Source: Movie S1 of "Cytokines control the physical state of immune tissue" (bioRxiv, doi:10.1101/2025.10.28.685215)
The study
The authors combine agent-based computer models with live imaging of primary human B cells, isolated from donor blood and cultured in suspension, and test whether signals normally supplied by T follicular helper cells affect how B cells behave as a collective.

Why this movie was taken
It is part of the basic description of the culture system. Label-free transmitted light (the paper describes brightfield imaging); no fluorescent marker. Eight fields in four columns, labelled NT (presumably not treated), IL4, IL21 and CD40L (the paper uses multimerized CD40L, a ligand that stimulates the CD40 receptor on B cells). The two rows are not labelled; they may be different donors, replicates or seeding densities, which is unsure. Scale bar 200 µm in each panel. The printed clock runs from 0 min to 83 h 10 min, about 10 min per distinct frame (calculated from the frame count); many frames in the file are duplicates.

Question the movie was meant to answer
How does the spatial arrangement of the B cells change over time, if at all, in each condition, and do the conditions differ?

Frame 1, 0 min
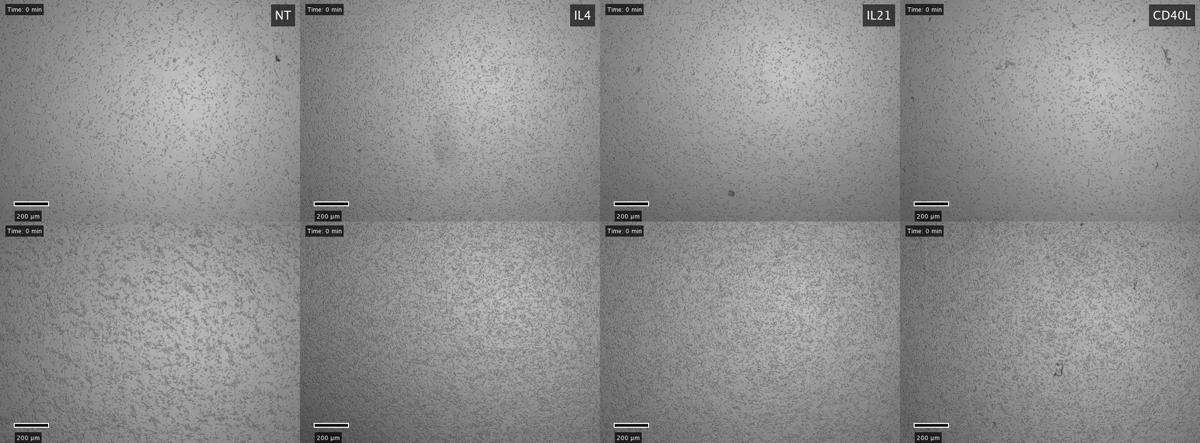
These are primary human B cells, small round lymphocytes that settle onto the floor of the well without spreading on it. In lymphoid tissue, T follicular helper cells supply B cells with CD40L, which engages CD40 and promotes survival and activation, and with IL-4 and IL-21, which act through JAK-STAT signalling to support growth and differentiation. Other work shows that CD40 or IL-4 stimulation can also make B cells stick to one another, largely through LFA-1 binding ICAM-1. Here each signal is given without T cells, so any rearrangement must come from the B cells' own motility, adhesion, division and death, plus passive drift.

At the start, most cells lie dispersed as separate individuals, with no large aggregates in any condition. The lower fields hold many more cells than the upper ones, so their cells should meet more often whatever the treatment. The untreated lower field is the exception: its cells already form small, irregular groups with bare gaps between them, while its treated neighbours are more even. Uneven settling, handling or early contact adhesion could explain this, and one frame cannot separate them. That field therefore needs comparing with its own starting pattern. The few dark, angular bodies are probably debris, not clusters.

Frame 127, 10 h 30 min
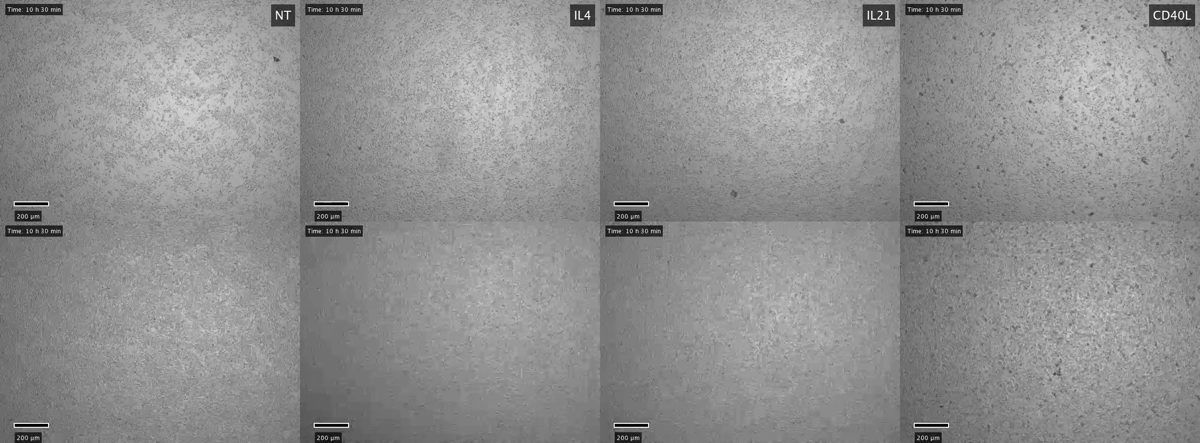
B cells given CD40L are gathering into compact aggregates, while the other conditions remain mostly a flat layer. In both CD40L fields small dark clumps appear by about 3.5 to 5 h, then become darker and more numerous by 10.5 h. They are distinct in the sparser field and finer and more crowded in the denser one. Their darkness suggests cells piled several deep. This is too early for division to build them, since activated human B cells usually take a day or more to divide, so existing cells must be meeting and sticking. CD40 signalling probably raises LFA-1/ICAM-1 adhesion, and the lag of hours fits that, though multimeric CD40L bridging cells directly is not excluded.

Cell cover rises in every field within the first 1 to 2 h, roughly doubling in most sparse ones, probably as more cells settle. Meanwhile the denser IL-4 and IL-21 cells pass through the same irregular groups and gaps as the untreated ones, and in all three the pattern fades by 5 to 10 h. The untreated field's grouping at the start was therefore mainly an early stage shared by all, and newly settled cells filling the gaps can explain its loss as well as weak adhesion can. Untreated cells at low density form loose, flat patches. The sparser IL-21 field stays mostly even but already holds one small compact body, visible from about 5 h and roughly 25 to 30 µm across at 10.5 h.

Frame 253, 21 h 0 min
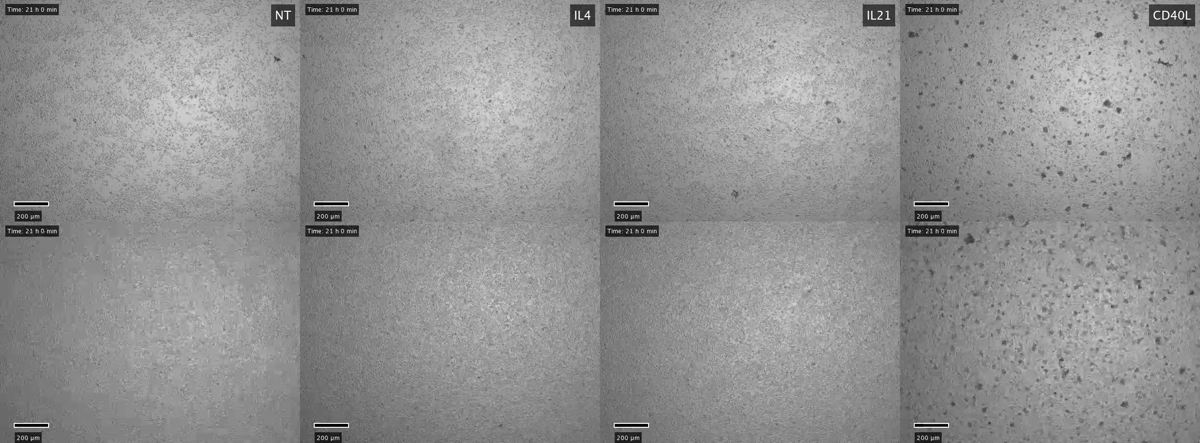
CD40L-treated B cells keep consolidating, turning many small clumps into larger, better separated aggregates. The change is gradual, and clearest in the denser field, where a fine, crowded mottling resolves into discrete dark bodies with paler, thinned-out ground between them. Many aggregates now span roughly 30 to 50 µm, several lymphocyte diameters, so each probably holds dozens of cells. Clearing around them favours recruitment of existing cells and merging of neighbouring clumps over division, which would still be early, though these intervals are too coarse to follow individual mergers. Continued growth suggests the B cells stay both motile and adhesive.

IL-21 departs a little further from a uniform layer. The single compact body present before 10.5 h persists in the sparser field, several more small ones join it by about 16.5 h, and some change position, unlike the fixed, probable debris. This may be weak adhesion among a minority of cells, and the denser IL-21 field does not clearly repeat it. IL-4 and untreated cells remain essentially flat, so culture time alone is not enough to build compact aggregates.

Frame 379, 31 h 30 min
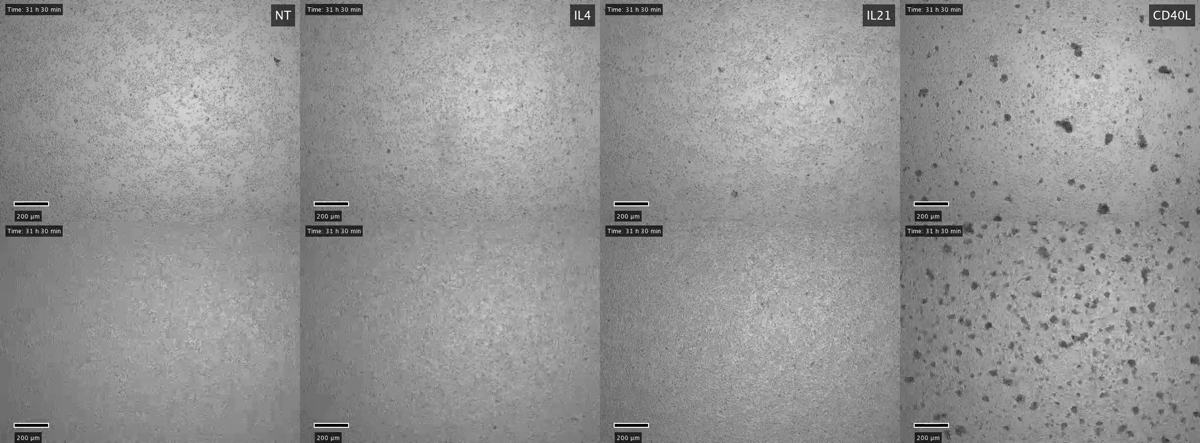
CD40L-treated B cells at low density have moved from gathering single cells to merging whole aggregates. After about 26 h small clumps become fewer while the largest reach roughly 80 to 100 µm, and many of these are lobed, as expected if clumps have joined without fully rounding up. Division may be starting to add cells by now, but it cannot by itself reduce the number of clumps, so coalescence is the better explanation. The aggregates also shift position between time points, probably through a mix of cell crawling and passive drift. One cell clump drifts up to a thin fibre that has lain in the field since the start, probably debris. It attaches at about 28 h, and the two become a single bulky body by about 30 h, so the cells stick to foreign material as well as to each other and can pull it along.

The denser field is at an earlier stage: its distinct aggregates still increase, nearly doubling in number since 21 h, and most stay smaller than the largest in the sparser field. Small clumps are probably still growing into view faster than they merge.

The few IL-21 clumps barely grow, and untreated and IL-4 cells stay nearly flat, which points to CD40 stimulation as the driver of sustained aggregation.

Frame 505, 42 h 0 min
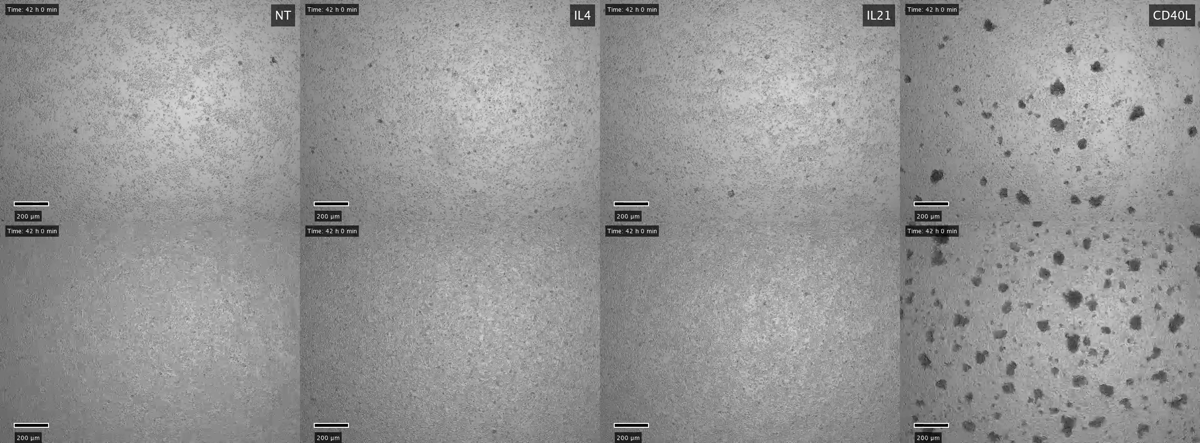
The B cells given CD40L keep coarsening by joining aggregates, and the denser culture now changes most. The number of its aggregates passes its peak and falls, as many small clumps give way to fewer, larger bodies with wider gaps, the biggest about 100 µm across, matching or slightly exceeding those in the sparser field. Crowding has delayed merging rather than prevented it. Division is now plausible and may add bulk, but the falling clump number still points to coalescence.

In the sparser field the largest aggregates grow little, perhaps because partners are now far apart. They still move and change outline, some becoming more compact while others stay lobed, so cells within them probably continue to rearrange. Loose cells remain between aggregates, so recruitment is incomplete; whether these cells are unresponsive, dying or simply not yet captured cannot be told without a marker.

Untreated, IL-4 and IL-21 cells still form no large aggregates. IL-21's few small clumps do not progress, but in the sparser IL-4 field small compact bodies under 30 µm rise from about two to about six, a first hint that IL-4 lets a few cells stick.

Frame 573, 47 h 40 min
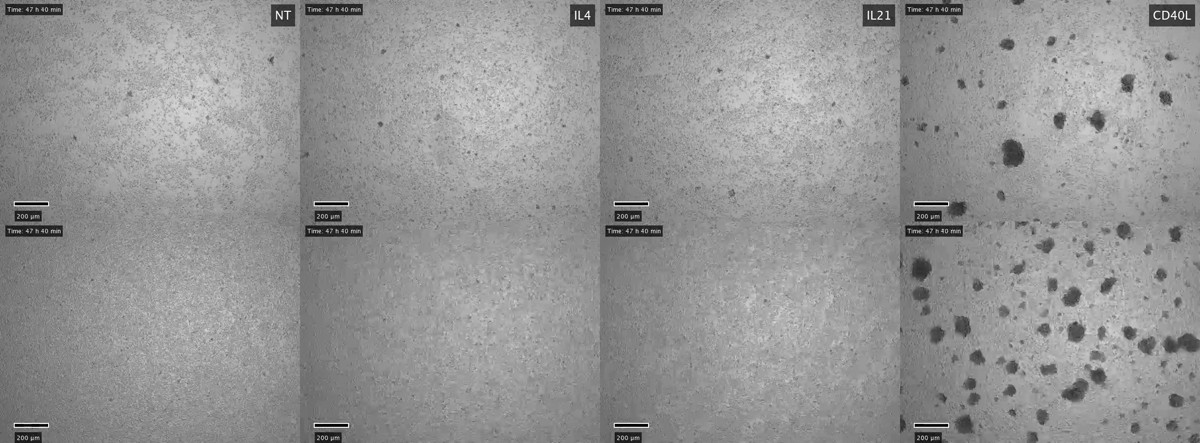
The CD40L-treated B cells are now fusing large aggregates, and the sparser culture leads. Two neighbouring aggregates touch by about 44 h, are one lobed mass by 44 h 50 min and a compact body by 45 h 40 min. That body then meets another aggregate, and by 47 h 40 min they form a notched mass of roughly 130 by 160 µm. Doubling in bulk within an hour is far too fast for division, and rounding up within hours suggests that cells exchange contacts and rearrange, pulling the mass together.

The last partners approached from opposite sides, one covering roughly 250 µm in an hour. Uniform drift cannot explain this; local flow or collective crawling and traction could. Aggregates far apart can therefore still meet, so the stall I noted in this field was temporary.

The denser field also has fewer small clumps, some larger bodies and aggregates touching in a chain. Untreated, IL-4 and IL-21 cells still form no compact aggregates; blotchier texture in the denser cytokine fields may reflect focus.

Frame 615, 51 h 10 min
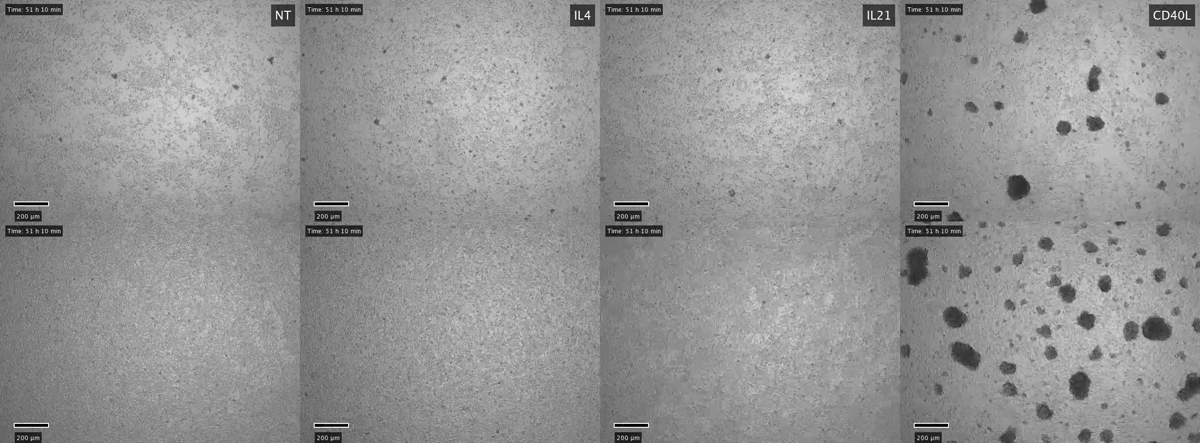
The B cells given CD40L are turning newly joined aggregates into compact bodies, and the denser culture has caught up. Its touching chain becomes one elongated mass, about 230 µm long at 49 h 20 min, then shortens and thickens to an oval of roughly 165 by 130 µm by 51 h 10 min. Contact is therefore followed by hours of rounding, as in a tissue behaving like a viscous fluid: cells probably exchange neighbours to gain contacts, perhaps helped by actomyosin contraction. Other pairs are still elongated, showing earlier stages of the same process.

In the sparser culture, the notched mass rounds up while travelling about 200 µm, and takes in a small clump beside it at about 50 h. Some neighbouring aggregates barely move, again arguing against uniform drift. Two other aggregates have just met and form a dumbbell.

Untreated, IL-4 and IL-21 cells form no large aggregates. Texture in the denser IL-4 field comes and goes between time points, so focus may explain it. The denser IL-21 layer is different: pale, cell-poor gaps open in it and persist, so these cells probably rearrange within a flat layer. A few small compact bodies dot the sparser fields, rather more with IL-4 and IL-21 than without treatment.

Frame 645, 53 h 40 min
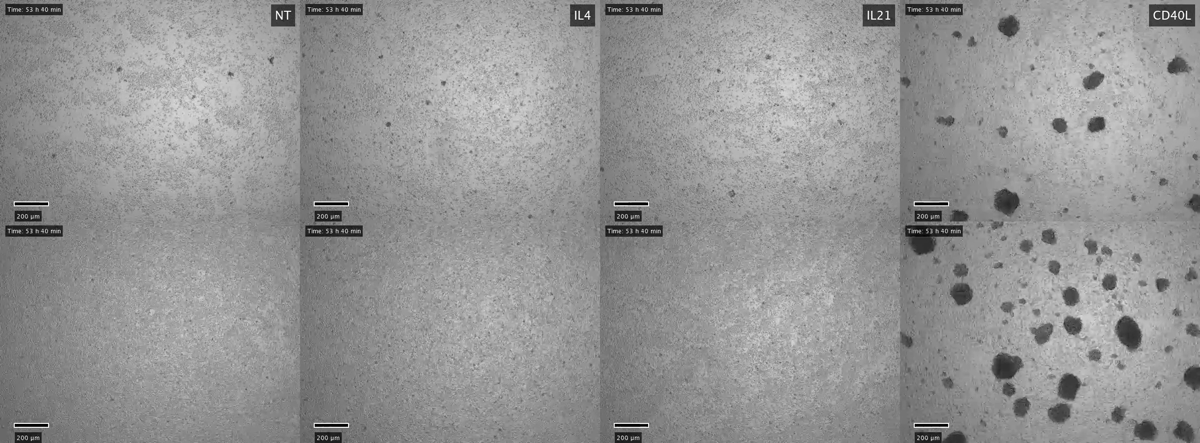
The CD40L-treated B cells keep coarsening by absorbing neighbouring aggregates, and several fusions now run from contact to a single body within this interval. In the denser culture, a small aggregate touches the large oval by 51 h 40 min, forms a broad-necked shoulder by 52 h and is absorbed into a smooth outline by about 52 h 50 min. The oval then turns on its long axis but stays elongated, so fusion outpaces full rounding. Another large body captures a small neighbour at about 52 h 30 min, and an hour later only a shrinking bump remains.

In the sparser culture, the earlier dumbbell shortens to an oval, and two further pairs join and compact. Fast neck filling suggests that cells readily exchange contacts under strong adhesion, probably with cortical contraction. Yet two nearby aggregates, roughly 100 µm apart, do not close their gap, which argues against a general attraction at that distance; fusion probably depends on chance encounters.

Untreated, IL-4 and IL-21 cells form no large aggregates.

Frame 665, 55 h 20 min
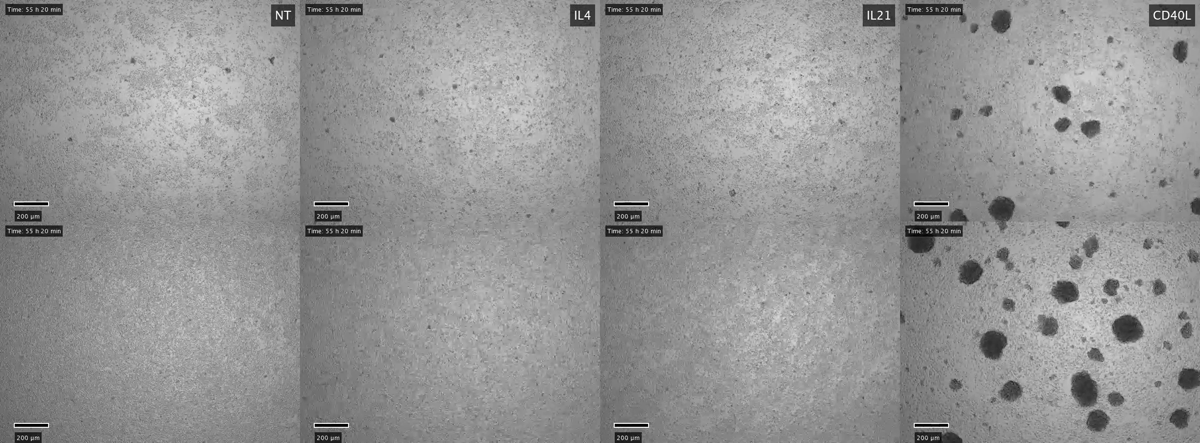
The CD40L-treated B cells complete further fusions in the denser culture and also round up older ones. Two aggregates near the middle close a gap of roughly 70 µm, touch by 54 h 10 min, shorten through a bean shape and form a compact oval of about 160 by 135 µm by 55 h 20 min. The large oval that had stayed elongated is now nearly round, and the shoulder on another big body disappears. Rounding therefore continues, but more slowly in larger masses, as expected if cells must rearrange across more tissue. The newest large fusion, formed around 54 h, is still elongated.

In the sparser culture, the two aggregates I said were not closing now draw nearer, to a gap of about 50 µm, while a third travels roughly 200 µm toward them. None touch yet. This weakens my argument against attraction, though crawling, traction through loose cells or local flow could equally bring them together.

Untreated, IL-4 and IL-21 cells form no large aggregates.

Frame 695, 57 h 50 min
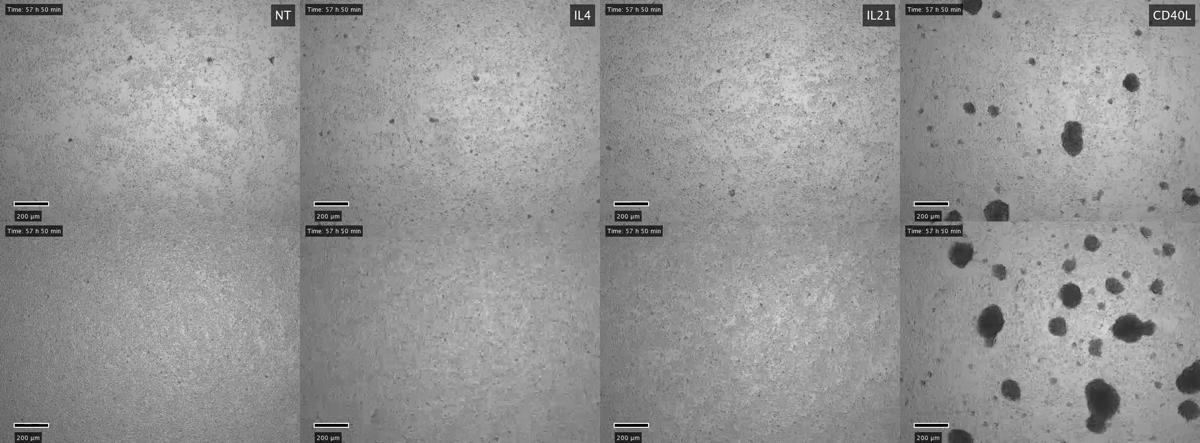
The CD40L-treated B cells turn close neighbours into single masses in both cultures, which settles the gap I used at 53 h 40 min to argue against attraction: it did close. In the sparser field, all three approaching aggregates form a touching cluster by about 56 h 40 min, two of them blend by 57 h, and by 57 h 50 min they are one elongated mass of roughly 200 by 130 µm.

In the denser culture, the newest large body absorbs a neighbour between about 56 h 10 min and 57 h 20 min, then gains another at its end. A small aggregate closes on the round body over roughly 2 h and is now joined by a narrow neck, while another large body takes in small clumps. Necks fill within an hour or so, again implying fluid-like cell rearrangement. Similarly spaced neighbours nearby stay apart, so the approach is selective, and local traction, crawling or flow all remain possible.

Untreated, IL-4 and IL-21 cells form no large aggregates.

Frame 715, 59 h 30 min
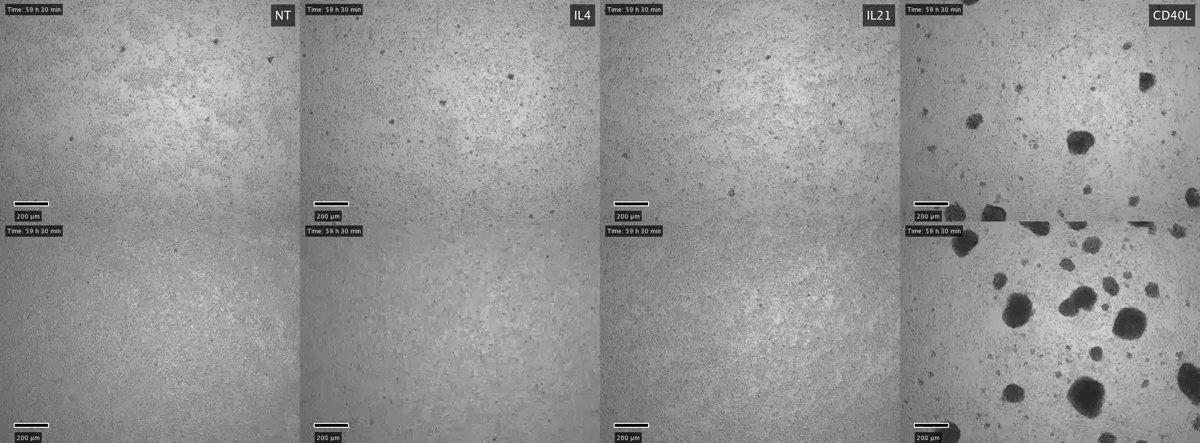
The CD40L-treated B cells spend this interval turning joined aggregates into rounded bodies, especially in the denser culture. The small aggregate joined by a narrow neck becomes a broad shoulder within 20 min, is absorbed by about 58 h 20 min, and its host is nearly round, about 190 µm across, by 59 h 30 min. The largest body takes in the neighbour attached at its end and becomes compact, roughly 220 µm across. A third body swallows a small clump caught at about 57 h 50 min, passing through a notched shape to an oval. Such rapid rounding weakens my claim at 55 h 20 min that larger masses round more slowly; contact geometry and cell state may matter too. Two central aggregates then close a gap of roughly 75 µm, touch by 59 h 20 min and share a broad neck ten minutes later, implying strong adhesion with readily rearranging cells.

In the sparser culture, the elongated mass becomes compact and two small clumps fuse, so both sizes follow the same sequence.

Untreated, IL-4 and IL-21 cells form no large aggregates.

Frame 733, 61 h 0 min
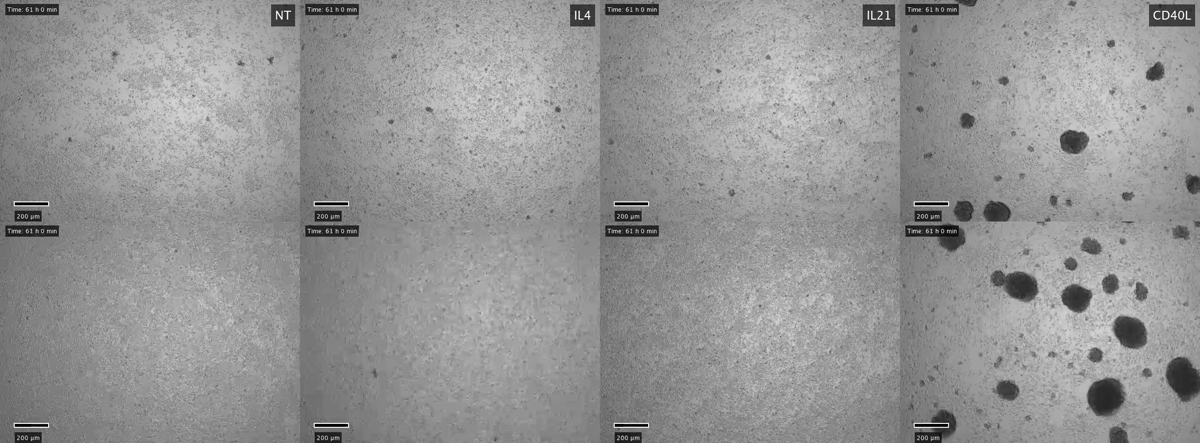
The CD40L-treated B cells mostly reshape joined aggregates in the denser culture. The central pair continues past its broad neck, becomes an oval by about 60 h and is a compact body of roughly 180 by 160 µm by 60 h 40 min, again as expected for strongly adhesive cells that exchange neighbours. A large body beside it grows a tapered side from 59 h 40 min, probably by taking in a small clump, then smooths into an oval. Another swings its long axis toward a small neighbour and touches it by 61 h.

In the sparser culture, two small clumps almost meet around 60 h 30 min but separate again, so closeness alone does not ensure fusion.

Untreated, IL-4 and IL-21 cells form no large aggregates. One small dark body in the sparser IL-4 field shifts roughly 300 µm, mostly within half an hour, while a nearby one barely moves. Long, uneven travel therefore does not require CD40L, which favours local flow as one contributor; CD40 stimulation probably matters most for making contacts last.

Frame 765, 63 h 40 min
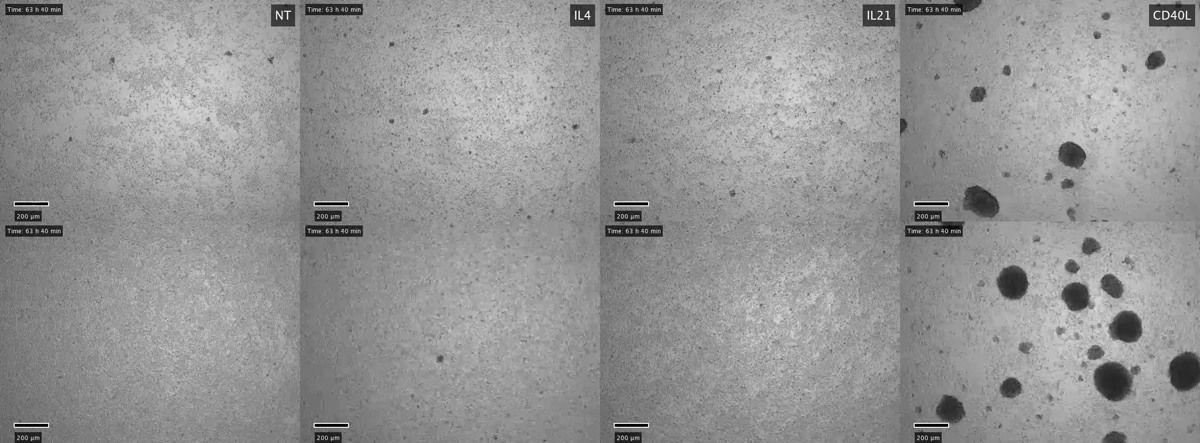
The CD40L-treated B cells carry three more joins through to single bodies, and older masses round up alongside them. In the denser culture, the aggregate that had just touched a large body becomes a broad shoulder by 62 h, is absorbed into an oval by 62 h 20 min and leaves a nearly round mass, about 190 µm across, by 63 h 20 min. Two smaller aggregates hold a gap for over an hour, close it within about 20 min, touch by 62 h 50 min and are a single oval by 63 h 10 min. Such abrupt approach fits intermittent flow or traction through bridging cells better than steady attraction, and the quick blending again implies cells rearranging under strong adhesion.

In the sparser culture, two large neighbours meet by about 62 h 20 min and form one elongated mass, about 240 µm long, an hour later.

Untreated, IL-4 and IL-21 cells form no large aggregates. One compact body in the denser IL-4 field, about 40 to 45 µm across, travels nearly 400 µm through the layer with little or no growth, so movement alone does not build an aggregate and weaker adhesion is the likelier limit.

